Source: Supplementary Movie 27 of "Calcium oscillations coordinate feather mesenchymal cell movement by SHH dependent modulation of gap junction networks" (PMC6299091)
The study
The authors culture pieces of embryonic chicken dorsal skin and film feather buds as they develop, asking how calcium, ion channels and gap junctions relate to the movement of mesenchymal cells.

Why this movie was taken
It belongs to a group of long calcium recordings (Movies 22-27) of buds on stage H&H 34 skin treated with a blocker of voltage-gated calcium channels (Nifedipine) or of gap junctions (Carbenoxolone or PMA). By its position it is probably a gap junction blocker, but which drug is unsure. Virus-infected cells express GCaMP6s (green, brighter when calcium rises) and mCherry (red, marks infected cells; the reference). Left panel: the two colours merged. Right panel: GCaMP6s/mCherry ratio in pseudocolour, probably dark blue low and warmer colours high. The view is probably a virtual section through a 3D stack; bud orientation is not labelled. The clock appears to be hours:minutes:seconds, 00:00:00 to 09:12:01; explant stacks were taken every 6 min. Scale bar 50 µm.

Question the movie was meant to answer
What does calcium do over time, and where in the bud, under this treatment?

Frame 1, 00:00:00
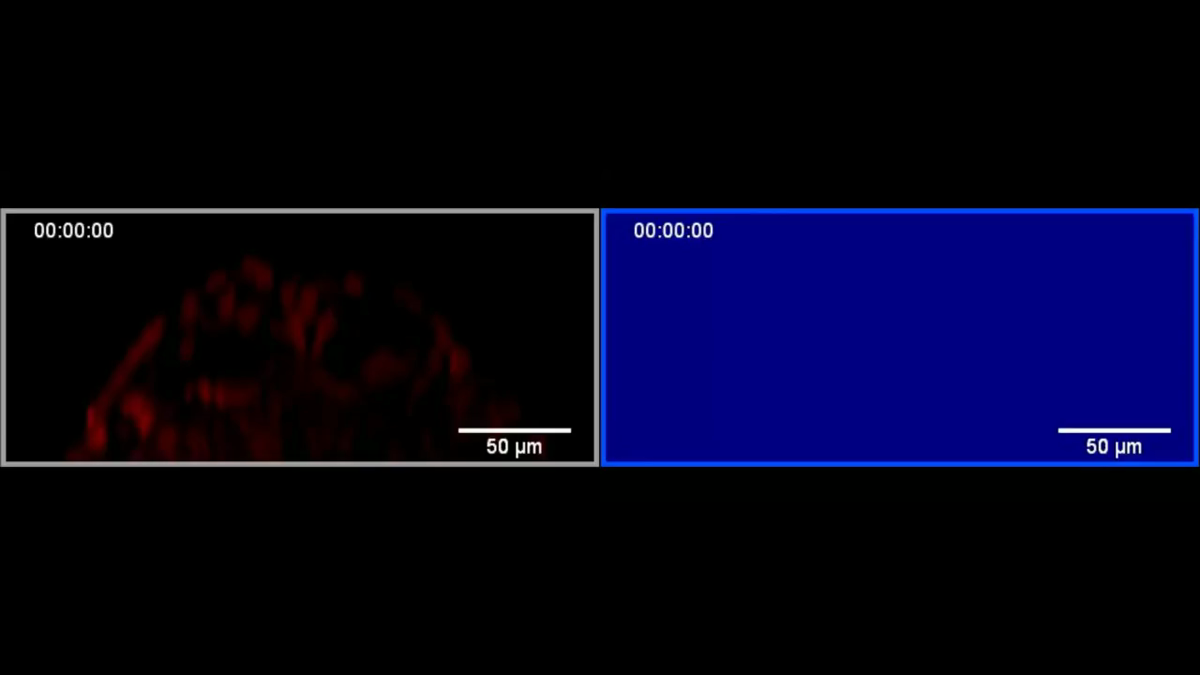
The feather bud is a dome of mesenchyme under a thin epithelial sheet. As it elongates, its mesenchymal cells move collectively. Work on these buds links that movement to calcium entering through plasma-membrane channels, and gap junctions, which pass ions and small messengers between neighbours, can coordinate the calcium activity of many cells; connexin-43 is the most abundant connexin there [PMC11161087]. This recording probably removes that coupling with carbenoxolone or PMA, although the drug is not certain. It asks whether cells still raise calcium, and whether they do so together, alone or in one region of the bud.

At the start, the bud already stands as a dome nearly 200 µm across at its visible base. The mCherry-marked cells are scattered through it because viral infection is patchy, so the dark gaps probably hold unlabelled cells rather than empty space. Cells along the flanks lie stretched parallel to the surface; some of these may be epithelial, since nothing here marks the boundary between the two tissues. Several cells in the core are spindle-shaped and point roughly toward the tip, a shape common in mesenchyme, though one frame cannot show movement.

Calcium is at rest as far as the reporter can tell: GCaMP6s is barely detectable beside mCherry, and the ratio sits uniformly at the bottom of its scale. Brief transients could fall between stacks taken several minutes apart, and cells outside this section are not seen.

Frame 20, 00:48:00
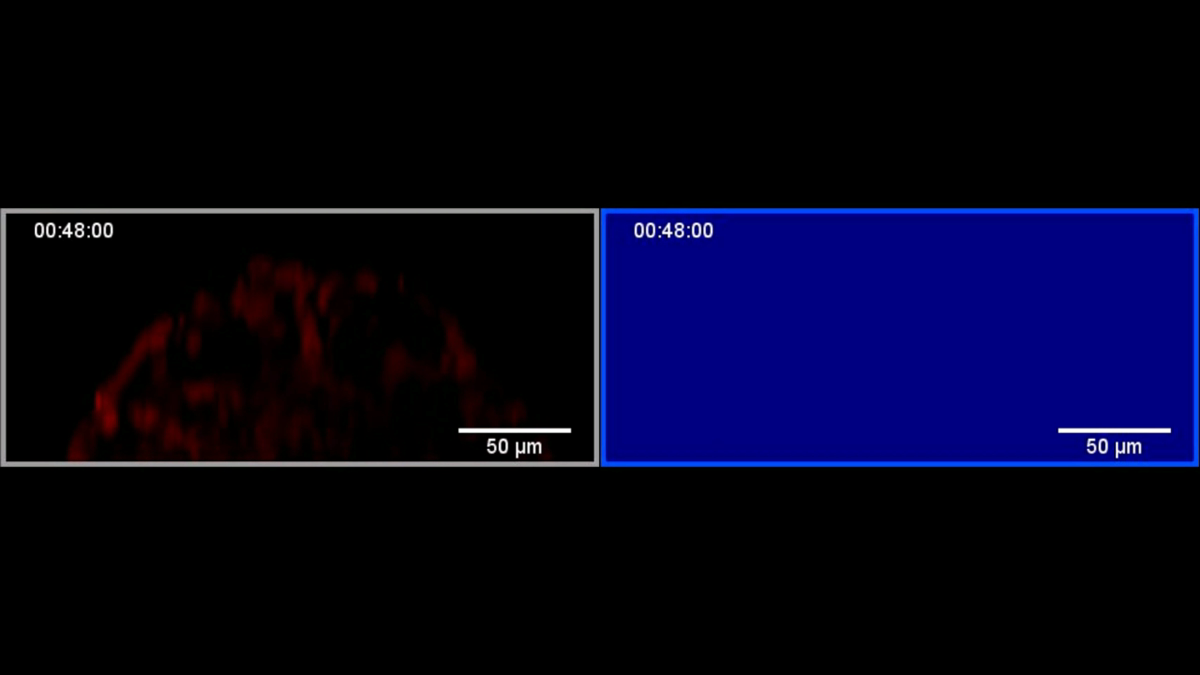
Marked cells are motile while their calcium reporter stays quiet, and one flank begins to climb. The bright lower end of the long flank band rises about 7 µm and moves about 4 µm inward within the first 40 minutes, then pauses. The upper flank and the opposite flank shift only some 3-4 µm, sideways in the same direction, with little or no rise, so the lower flank deforms in addition to any drift or tilt of the whole explant.

Other changes are local. Near the same flank, a bulky mCherry-marked cell narrows into a slender, faint shape by 24-32 minutes, and only a small compact profile remains there by 48 minutes; it may have changed shape or slid partly out of this thin section. From about 24 minutes, a thin branch runs inward from the upper end of the flank band and reaches roughly 15-20 µm. This is probably a protrusion probing the core, though a neighbour entering the plane would look similar. The paired spindle cells below the tip also rearrange into a single strand.

The GCaMP6s/mCherry ratio stays at its floor throughout, so these movements need no calcium rise detectable here; with stacks 8 minutes apart, small or brief ones could be missed.

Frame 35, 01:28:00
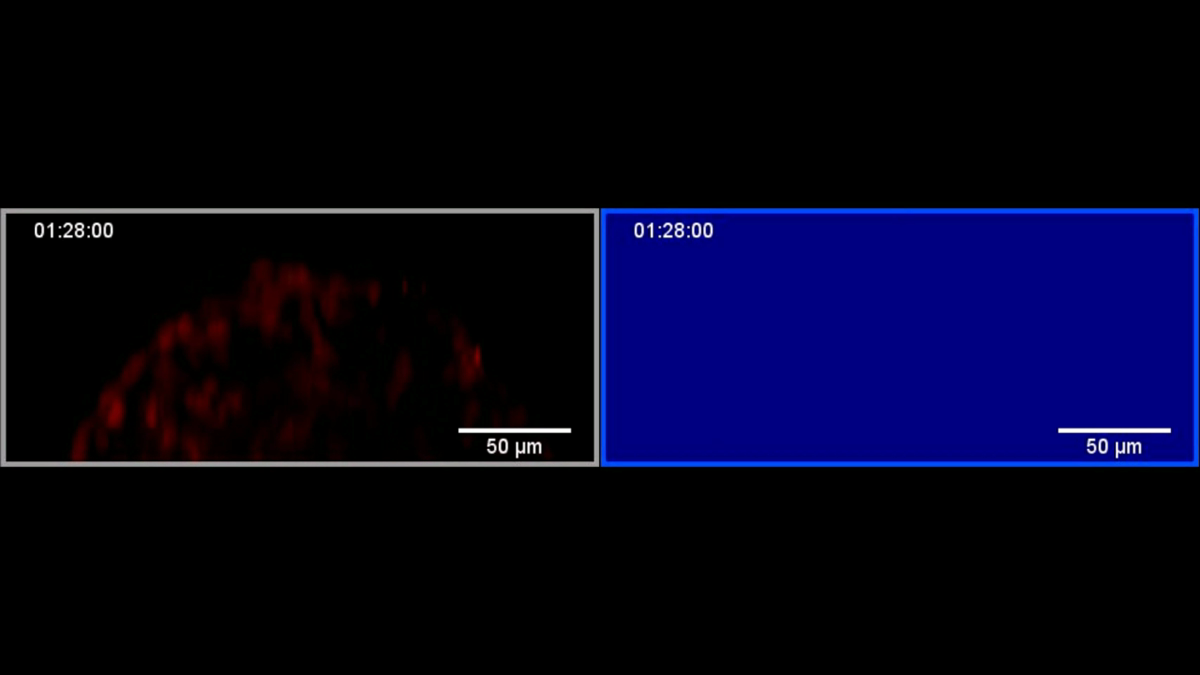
Mesenchymal cells keep changing places locally while calcium in this section stays undetectable. The long mCherry-marked flank band thins in its middle and, by 80-88 minutes, parts into a slender lower piece and a rounder upper one. It was therefore probably more than one cell, now sliding apart or partly leaving the section. A faint cell beside its upper end brightens by 64 minutes and lines up with it. Lower down, a broad profile narrows into a compact, brighter one. mCherry does not sense calcium, so this brightening means compaction or movement into focus, not signalling.

The inward branch has lasted about an hour, so my idea of a probing protrusion looks weaker; an elongated cell lying there fits better.

Both flanks and the tip also slide about 3 µm sideways in the same direction, with little gain toward the tip. Part of the core does not follow, so this is probably explant drift combined with slight tilting or deformation rather than outgrowth. The ratio remains at its floor, so no calcium rise, synchronous or isolated, has been detected here yet, and this movie alone cannot credit that to the drug.

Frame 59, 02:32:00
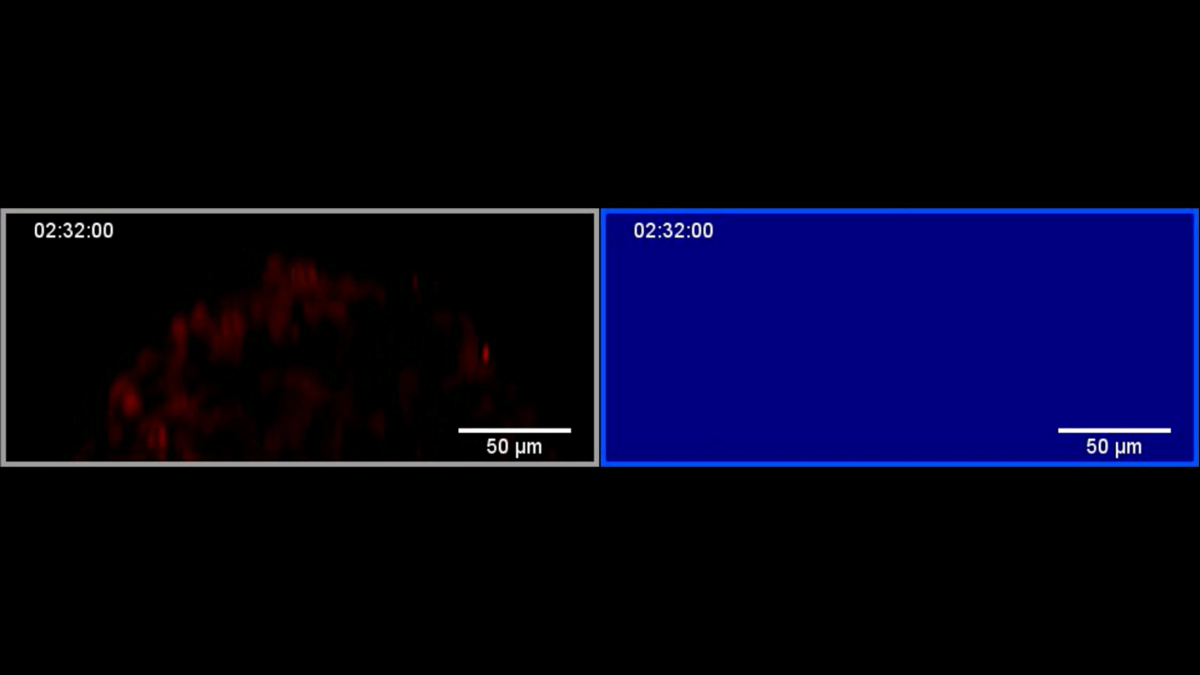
The outer part of the bud keeps sliding sideways together, and one flank now climbs again. Marked cells on the flank with the bulky cell move about 6-8 µm in 64 minutes, up the dome and across it, gaining some 4-5 µm of height. Those at the tip and on the opposite flank move roughly 4-5 µm the same way but rise only about 1 µm. Whole-bud tilting or explant drift could produce the shared sideways part as easily as collective migration, but not the unequal climb by drift alone. Two inner spindle cells do not follow: by about 120 minutes they lie side by side nearer the base, so the tissue is probably deforming rather than shifting rigidly.

The stretched flank cell stays long until about 104 minutes, then shortens into a faint, rounder profile as the lower flank steepens, perhaps as local tension eases or the cell leaves the section.

The ratio stays at its floor, indistinguishable between bud and background, so calcium may sit below the displayed range rather than be absent. No detectable calcium rise accompanies this movement.

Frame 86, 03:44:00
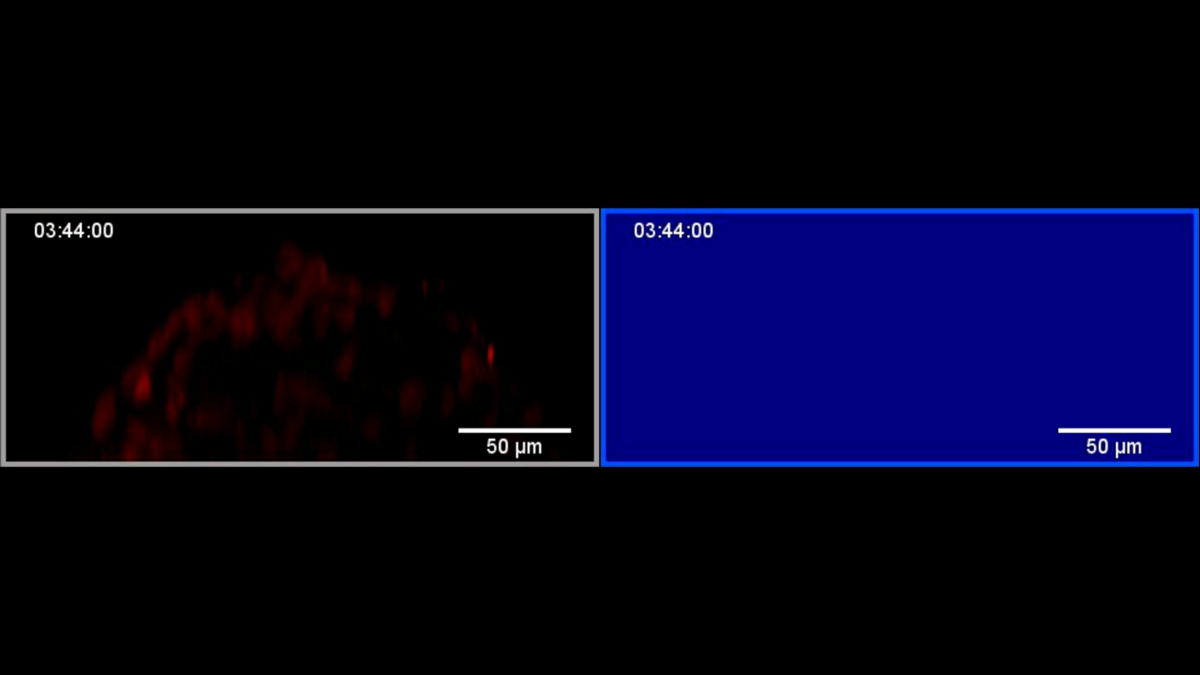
The marked outer cells on one flank, whether mesenchymal or epithelial, keep advancing up and over the bud, and plain explant drift now explains it less well. The bright flank cell travels about 9-10 µm upward and inward in 72 minutes and the tip edge rises about 5 µm, but the opposite flank shifts only 2-3 µm sideways and the core shows no matching displacement. The bud is therefore deforming or tilting, perhaps elongating, as its cells migrate or are carried along by neighbours.

Along the moving flank, a faint cell above the bright one lengthens and, by 03:28-03:44, joins the cells above it into a nearly continuous arc under the surface. A separate inner strand stays parallel to it; its lower end condenses, then fades. An elongated cell appears outside and below the bright one from about 03:20, probably entering the section or following upward.

The GCaMP6s/mCherry ratio stays at its floor, so this sustained movement still has no detectable calcium rise.

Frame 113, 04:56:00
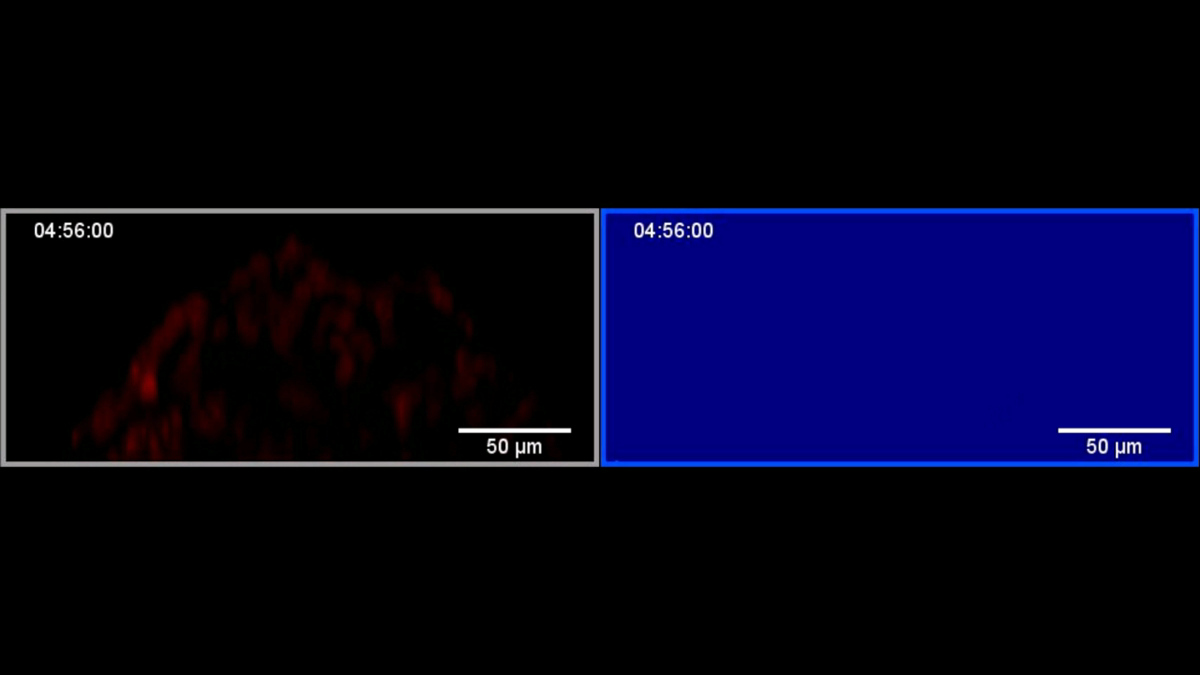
One deep cell raises calcium briefly, the first rise detected in this section. At 04:24 GCaMP6s brightens over about 10 µm on the core-facing side of a funnel-shaped, mCherry-marked cell, between the core and the flank opposite the bright cell. The ratio is at its floor at 04:16 and again at 04:32, while mCherry marks the cell before and after, so this is more likely a short transient than a cell passing through the plane. Seen in one stack only, it lasted under 16 minutes. No other marked cell in the section joins it, which shows that the reporter works and that at least one cell can signal alone.

The flank, meanwhile, has nearly stopped advancing. Its bright cell moves only 2-3 µm inward in 72 minutes, with almost no upward gain, against 9-10 µm in the previous interval, so that movement was a phase rather than a steady march toward the tip. The tip edge still rises about 3 µm. The surface arc thickens into a smoother band, then by 04:56 a gap separates it from the tip group. The inner strand splits by 04:08 and persists as a faint wedge; it was probably two or more cells. The upper core changes abruptly after 04:40, which suggests that tilting brings different cells into the section.

The flank slows before the transient and stays quiet itself, so nothing here links the two.

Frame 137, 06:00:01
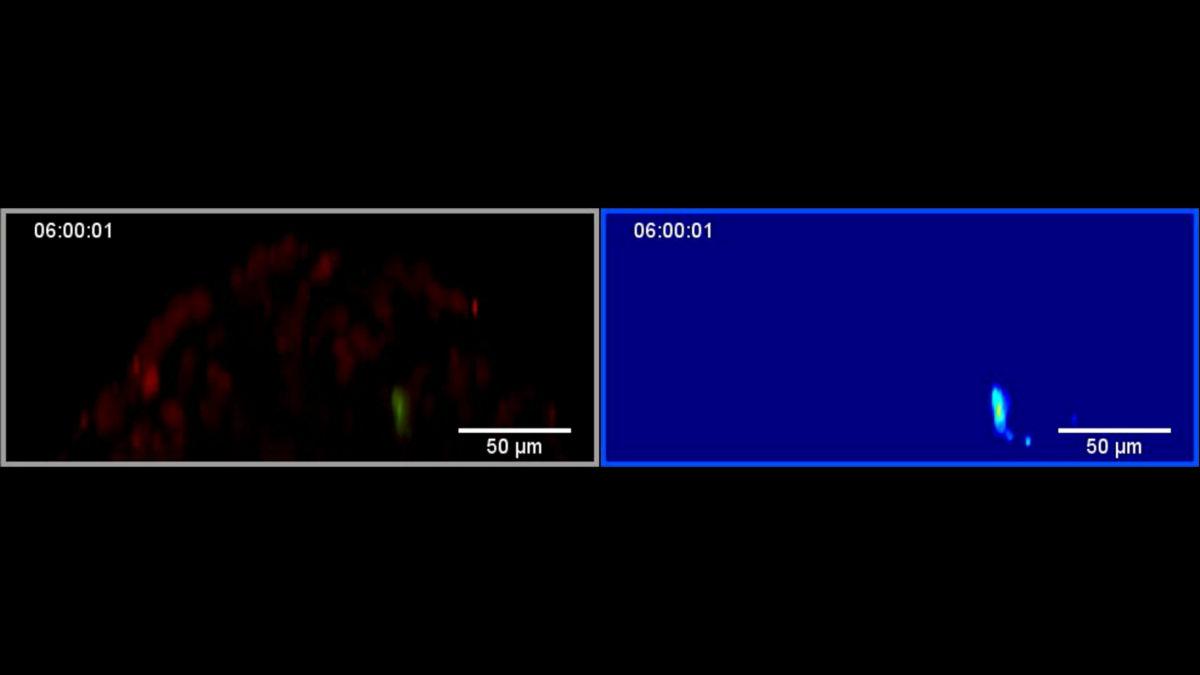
A deep mesenchymal cell raises calcium again, and this time the rise lasts. It lies between the core and the flank opposite the bright cell, within about 4 µm of the 04:24 transient, so it is probably the same cell. Its mCherry already marked that spot at 04:56, so arrival of a new cell is a less likely explanation. Its ratio is at the floor at 05:36, clearly raised along about 20 µm of its length by 05:44, and stronger and broader at 06:00, when GCaMP6s outshines mCherry. A single short transient has thus been followed, 80 minutes later, by a sustained elevation.

A small spot near its base appears by 05:52, and a faint one about 30 µm outward by 06:00. They may be processes, fragments or neighbours starting to respond, but most marked cells stay quiet. This isolation fits weak coupling without proving it. A rise held over several stacks could reflect channel entry, store release or membrane damage in a failing cell; the earlier transient, which recovered fully, argues that the cell was not simply dying from the start.

The flank's bright cell barely advances, so this event accompanies no collective surge.

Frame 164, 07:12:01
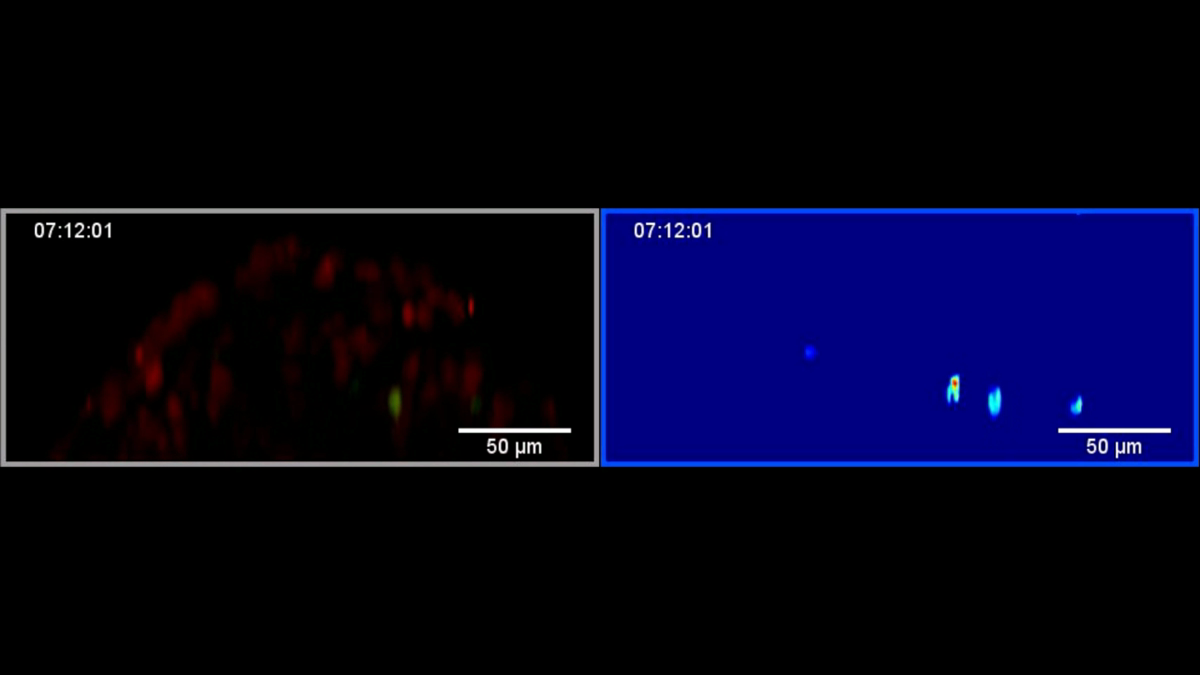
Calcium activity now involves several separate mesenchymal cells deep in the same side of the bud. The first cell stays elevated for the whole interval while its raised-ratio profile shortens from about 20 to 13 µm, mostly by 06:24. It may be contracting, leaving the section or failing. A second cell, about 18 µm nearer the core, rises between 06:24 and 06:32, peaks at 06:48, dips at 06:56 and is high again at 07:12, so it fluctuates rather than simply staying on. Both its fluorophores are dim, so its peak ratio is less certain.

The faint outward spot, closer to 35 µm away, strengthens by 06:56 and is probably a third responder; the basal specks beside the first cell vanished by 06:08. A very weak spot on the opposite side remains doubtful.

Staggered onsets, with no detectable wave between them, fit weak coupling but do not prove a blocker caused it. The bright flank cell barely moves, so these rises still accompany no collective advance.

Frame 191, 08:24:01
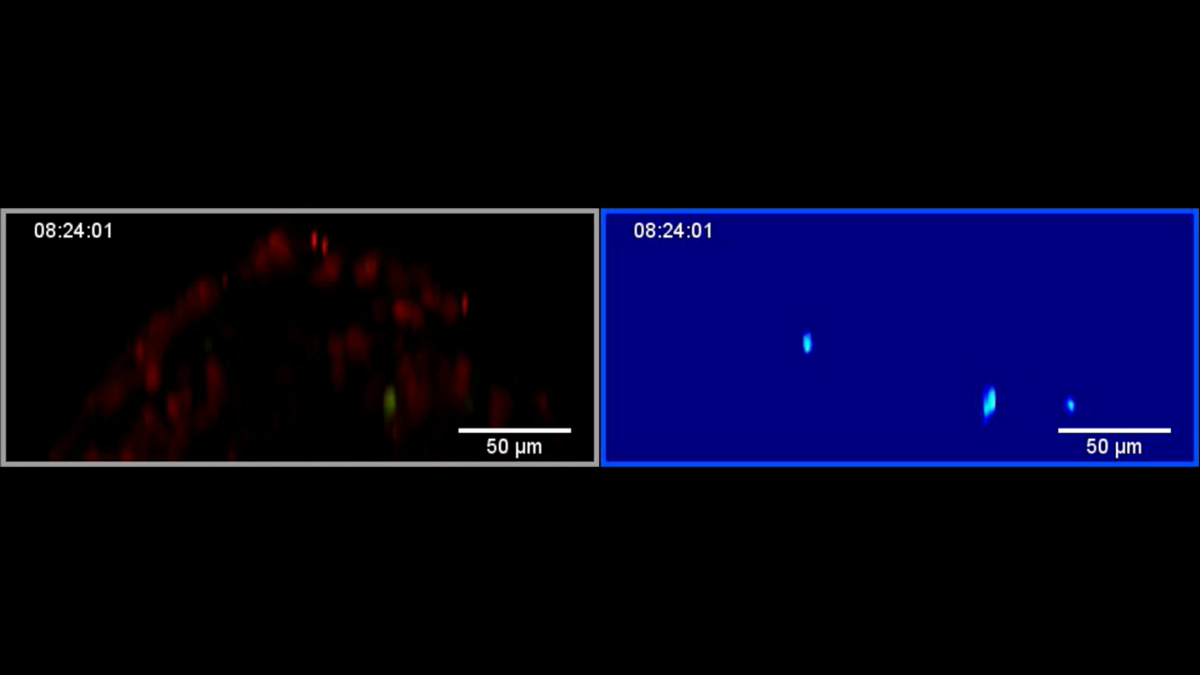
Calcium activity is no longer confined to one side of the bud: different mesenchymal cells switch on and off largely on their own schedules. The weak spot on the opposite side, which I called doubtful, is a real responder about 80 µm from the first cell. Its ratio climbs by 07:44, peaks near 08:08 and partly falls by 08:24. The fluctuating cell near the core is still high at 07:20, drops almost to the floor by 07:36 and does not visibly recover. The first cell stays elevated throughout, and the outward one weakens around 08:00 but persists.

A further mCherry-marked cell, about 18 µm tipward of the first, fires a strong transient: GCaMP6s is faint at 07:44, lights a profile about 17 µm long at 07:52 with a ratio as high as the first cell's, and is gone by 08:00. A small spot some 7 µm outward appears with it at 07:52, perhaps a process or a second cell. The transient therefore lasted no more than about 24 minutes.

Its cycle of rise and full recovery contrasts with the first cell's plateau, so cells here differ in how they handle calcium. Most changes are not simultaneous, which fits cell-autonomous activity under weak coupling, though sparse labelling could hide linking cells.

Two small mCherry-bright profiles appear near the tip surface without a ratio rise, perhaps cell fragments or cells entering the section. The bright flank cell still barely moves.

